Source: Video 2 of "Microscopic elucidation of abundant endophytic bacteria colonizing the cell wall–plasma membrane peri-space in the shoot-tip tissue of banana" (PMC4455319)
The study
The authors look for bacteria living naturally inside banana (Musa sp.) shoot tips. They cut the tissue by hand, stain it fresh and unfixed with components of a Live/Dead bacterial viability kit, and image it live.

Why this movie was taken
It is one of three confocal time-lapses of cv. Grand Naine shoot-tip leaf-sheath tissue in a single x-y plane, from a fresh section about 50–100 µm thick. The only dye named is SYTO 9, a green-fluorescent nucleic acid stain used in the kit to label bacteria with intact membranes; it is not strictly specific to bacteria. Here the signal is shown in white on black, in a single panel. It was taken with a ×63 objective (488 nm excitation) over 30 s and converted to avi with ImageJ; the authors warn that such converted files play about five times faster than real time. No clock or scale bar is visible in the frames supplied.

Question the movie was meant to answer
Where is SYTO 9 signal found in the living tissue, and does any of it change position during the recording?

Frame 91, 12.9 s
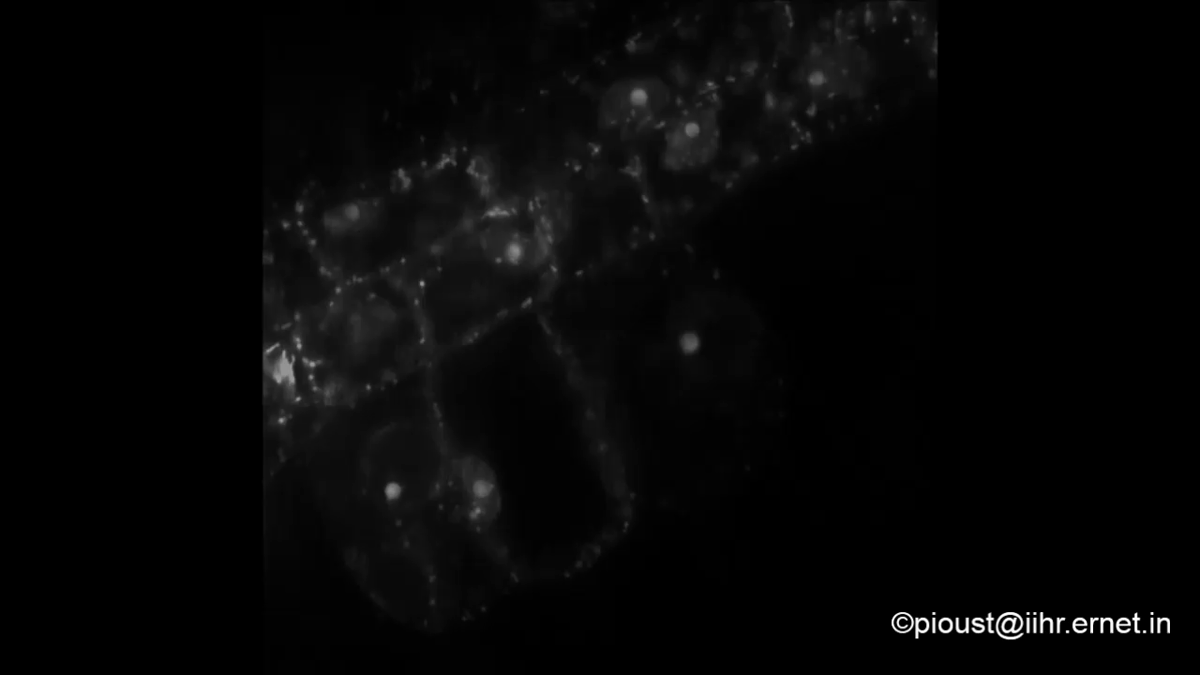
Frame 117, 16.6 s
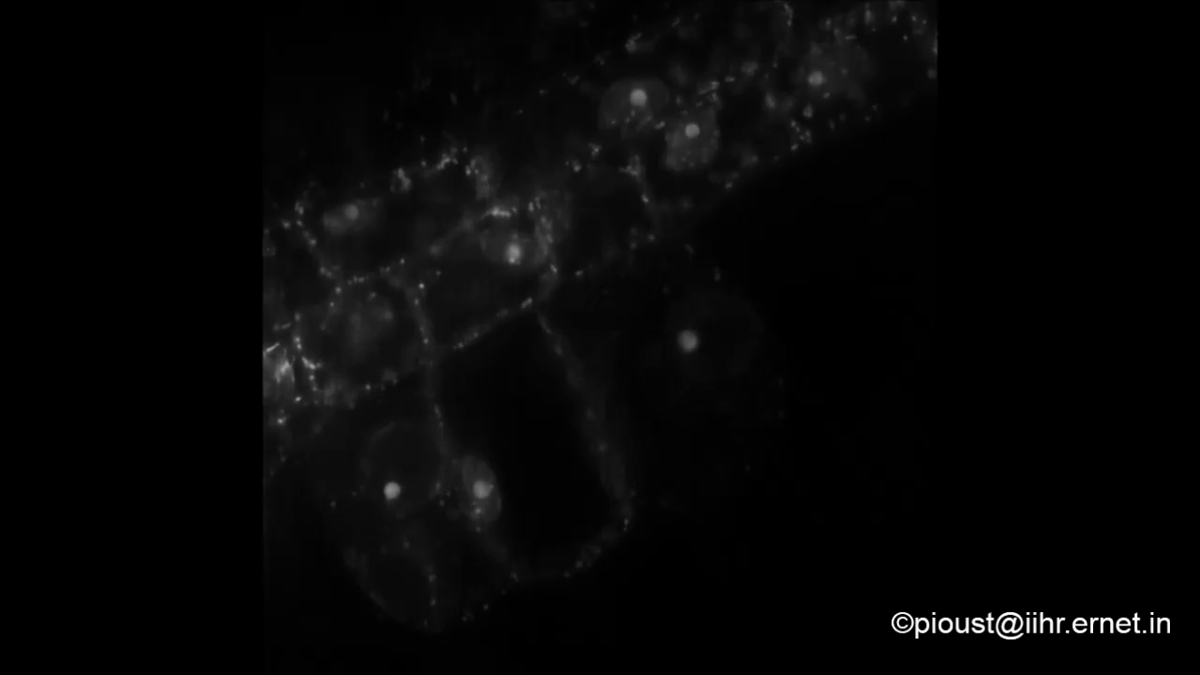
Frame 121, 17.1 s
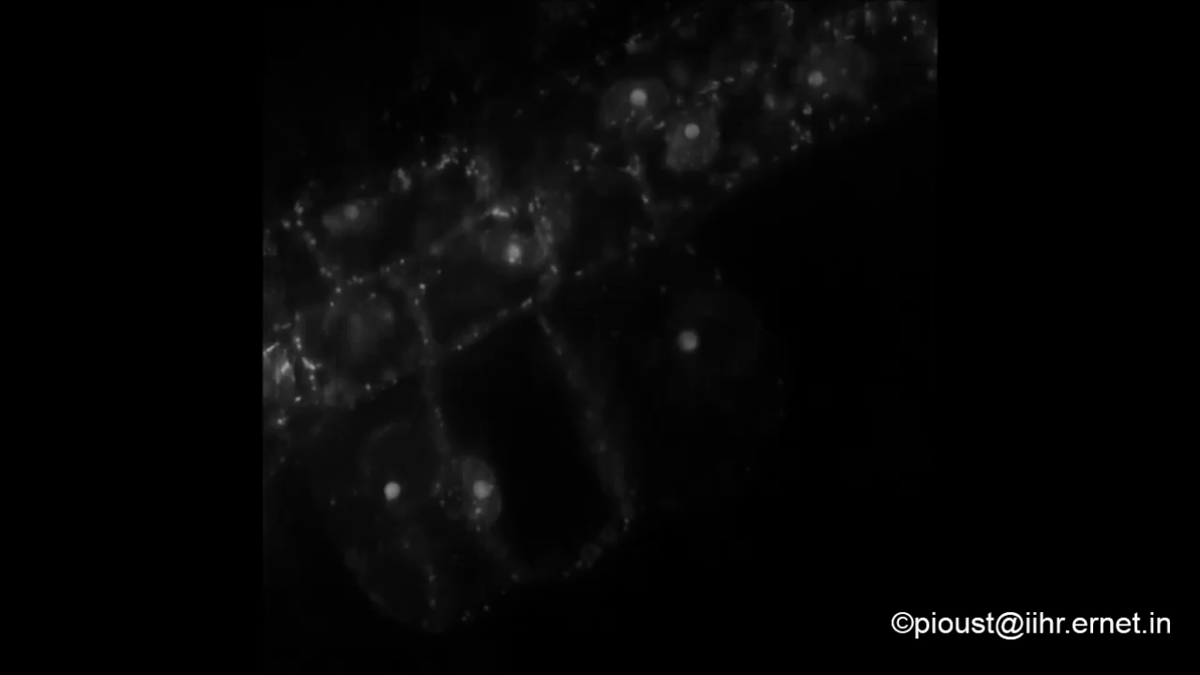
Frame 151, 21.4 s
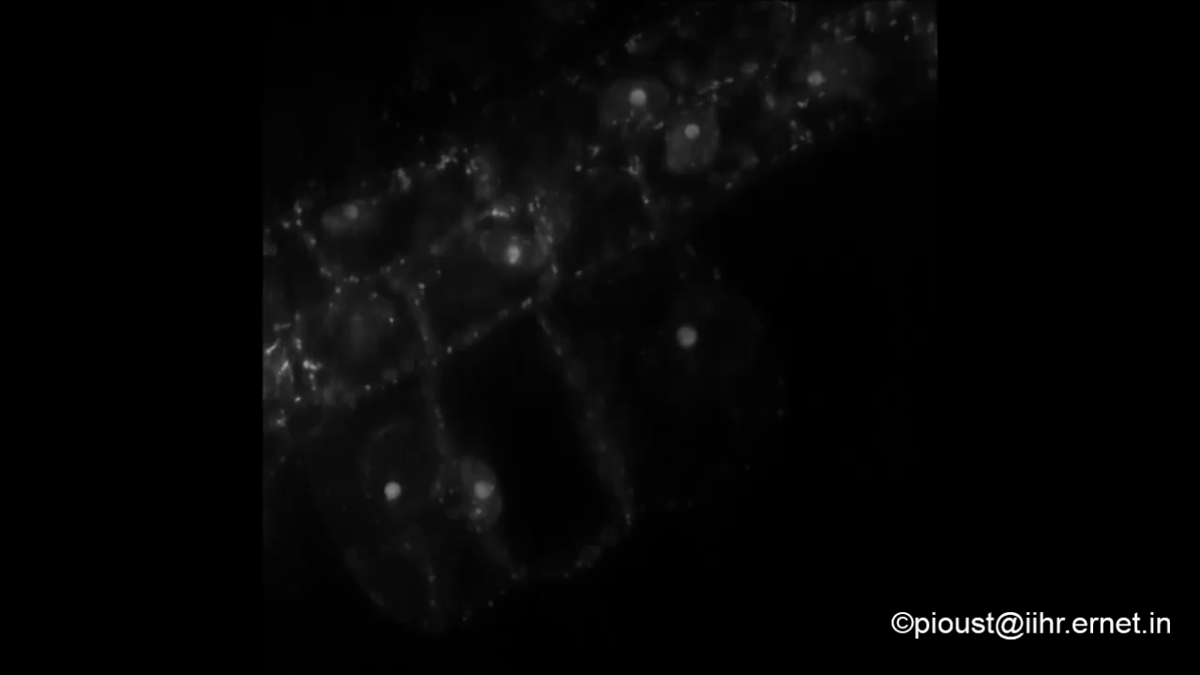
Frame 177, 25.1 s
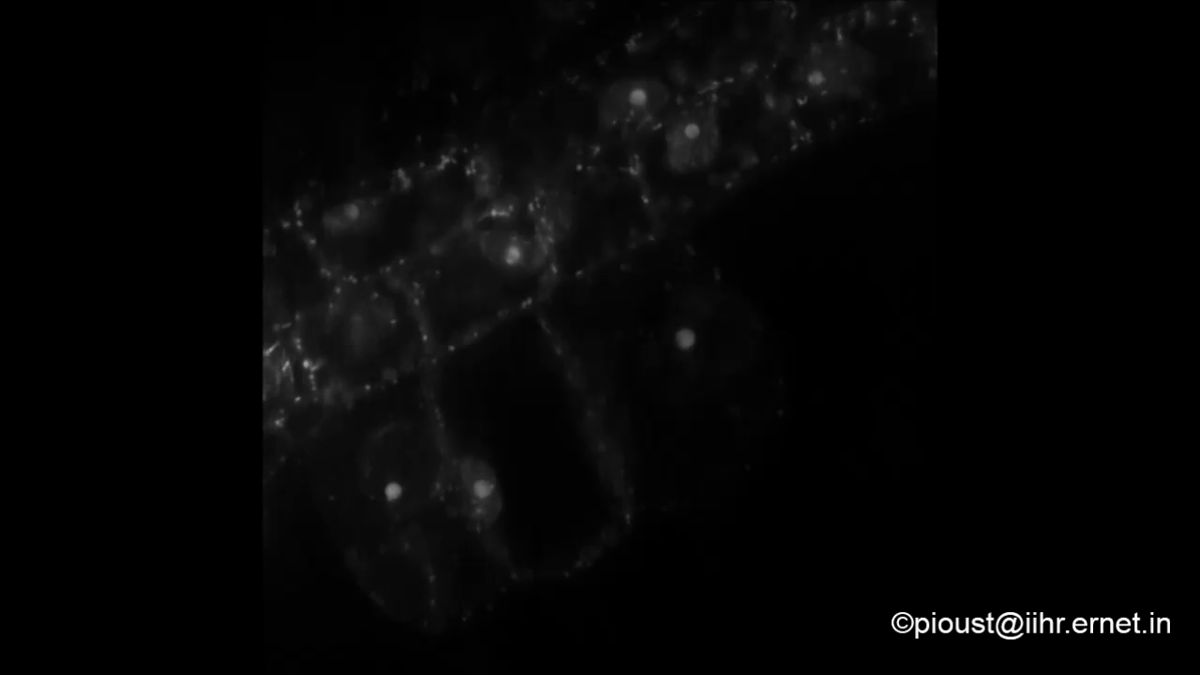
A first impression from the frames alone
One dot leaves a stationary neighbour, travels along the wall and stops just short of a cell junction. Seen: a dot separates from a fixed neighbour at about 13 s. It moves more than four of its own widths in one direction, with a pause, until about 19.6 s. It then stays near the wall junction, wavering or slipping back only slightly. Other dots on the same wall do not follow, so tissue drift and bulk streaming cannot explain it. Inference: the stop near the junction, where wall geometry and cortical cytoplasm change, suggests a physical catch or the end of a track. A motor-carried mitochondrion, a bacterium gliding between wall and membrane, and locally pushed fluid would all fit. This is the clearest candidate for non-thermal travel in the movie.

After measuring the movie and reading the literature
A bright speck slides along a cell wall
In fresh banana tissue, one glowing speck glides about five of its own widths along a cell edge, slows, slips back a little and hovers some way short of a corner; other specks in the same tissue also travel, but none was shown to stop at a corner.

What cannot be tested comes first: with one dye and no drug, marker or membrane label, these movies cannot say what the speck is, which side of the membrane it lies on, or what moves it.

What is seen is one event. A bright speck travels along the margin between the small-cell band and the large dark cell. Only 50 distinct images fill the 215 frames, and drift is at most 0.3 px. The speck appears close to a fixed neighbour at frame 91, pauses at frames 100-113, and is nearest the junction at frame 156. It then slips back 4.5 px and hovers. The tracked run is 23.6 px, four to six spot widths, while the neighbour stays within 0.17 px. Positions at keyframes alone tell the same story, and a second tracker recovers the run. Squared displacement grows faster than linearly, then levels off.

Video 1 proved to be the same recording, rotated, stretched, recoloured and slowed. It shows the same path, which argues against a compression artefact, though its early part fits less well. It is not a biological repeat. Video 3 is independent and has at least three clear runs, several specks following one line. On seven chosen margins of Video 2, 35 of 51 tracks stay within 4 px and five range beyond 12 px. The speck therefore belongs to a moving minority.

Two parts of the first reading do not survive. 'Leaves a neighbour' is ambiguous: the neighbour brightens just before, and the speck goes on brightening, so it may have passed by or come into focus. 'Stops at the junction' implies a catch; the speck slows gradually, halts 17-21 px short and partly returns, in one case. None of the other four long-range tracks clearly stops at a junction. A faint earlier spot seems to use the same path, so 'others do not follow' is also unsafe.

At an inferred 0.15 um per pixel and 0.6 s per image the speed is about 0.4 um/s, within reported mitochondrial speeds. I favour an organelle or similar body on a track or stream, at about 60%. Against it, the authors say this dye misses mitochondria, and their later paper reports particle motility surviving actin inhibitors, though for different-looking motion. A bacterium stays open at about 25%.

The paper already reports occasional moving particles at the cell edge and cites this video; no figure, all of which were opened, shows motion. What is left as new is one measured track and the shared origin of Videos 1 and 2. Interest is low.

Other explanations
1. Bacterium between wall and membrane (authors' view), ~25%. For: SYTO 9 signal; spot ~0.6-0.9 um (inferred scale), compatible with small cultured bacteria in Fig S4 by eye; TEM bodies beside the wall in Fig 6. Against: the movie cannot separate wall space from cortical cytoplasm; nuclei and nucleoli are plainly stained, so the dye enters plant cells; Fig S1 shows sub-micron granules inside cells that nothing here identifies.

2. Passive push by fluid or relaxing cut tissue, ~10%. For: the right-hand nucleolus also drifts. Against: the neighbour on the same wall stays within 0.17 px SD.

3. Confined diffusion, ~3%. Against: squared displacement grows faster than linearly. Softening: with the run's own step size P=0.003, not zero.

4. Different dots coming into focus in turn, or compression, ~2% for the main run. Against: one continuous peak; keyframe-only positions and Video 1 agree. For the very start, a focus change remains as likely as detachment. Keyframes fall on the same raw images in both copies, so pause timing is less secure.

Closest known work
Nearest: PMC4455319 (source, opened): the same movie, with occasional moving particles along the cell edge reported as bacteria. New here: only the measured track of one such particle, and that Videos 1 and 2 are one recording.

PMC7935954 (passages read): Arabidopsis mitochondria with actin-dependent directional runs and confined wiggling, separated by MSD, 0.05-1.0 um/s. Same pattern; differs in species and in having a labelled organelle.

PMC4038436 (2014 sequel, passages read): SYTO 9 peri-space particles and motile cytoplasmic particles in banana; motility persisted in 2,3-butanedione monoxime, latrunculin B or nocodazole. This counts against an actomyosin account if the particles are the same, but those were intracellular, Brownian-looking particles and not this directed run.

PMC13012880 (passages read): broad Golgi, mitochondrial and peroxisome speeds covering this value.

PMC3953408 (search abstract only): bidirectional mitochondrial movement on actin bundles.

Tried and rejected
The two-dimensional spot linker did not list this mover among its largest excursions, so it failed its positive control and its counts are unused. The one-dimensional tracker does find it, but it undercounts Video 3, where the fastest speck steps exceed its 6 px link limit, and its Video 2 margins were hand-picked. Tracks seeded at (525,318) and (370,405) jumped to adjacent peaks; only the neighbour and the (422,298) dot serve as stationary controls. Aperture photometry for the origin was blurred by bleaching and keyframe steps. A check failed and a check returned nothing; both were redone. The (655,225) run fades out between two fixed dots and the corner specks keep moving. Two searches aimed at organelle pausing or arrest at cell junctions gave no such report, which is a limited search.

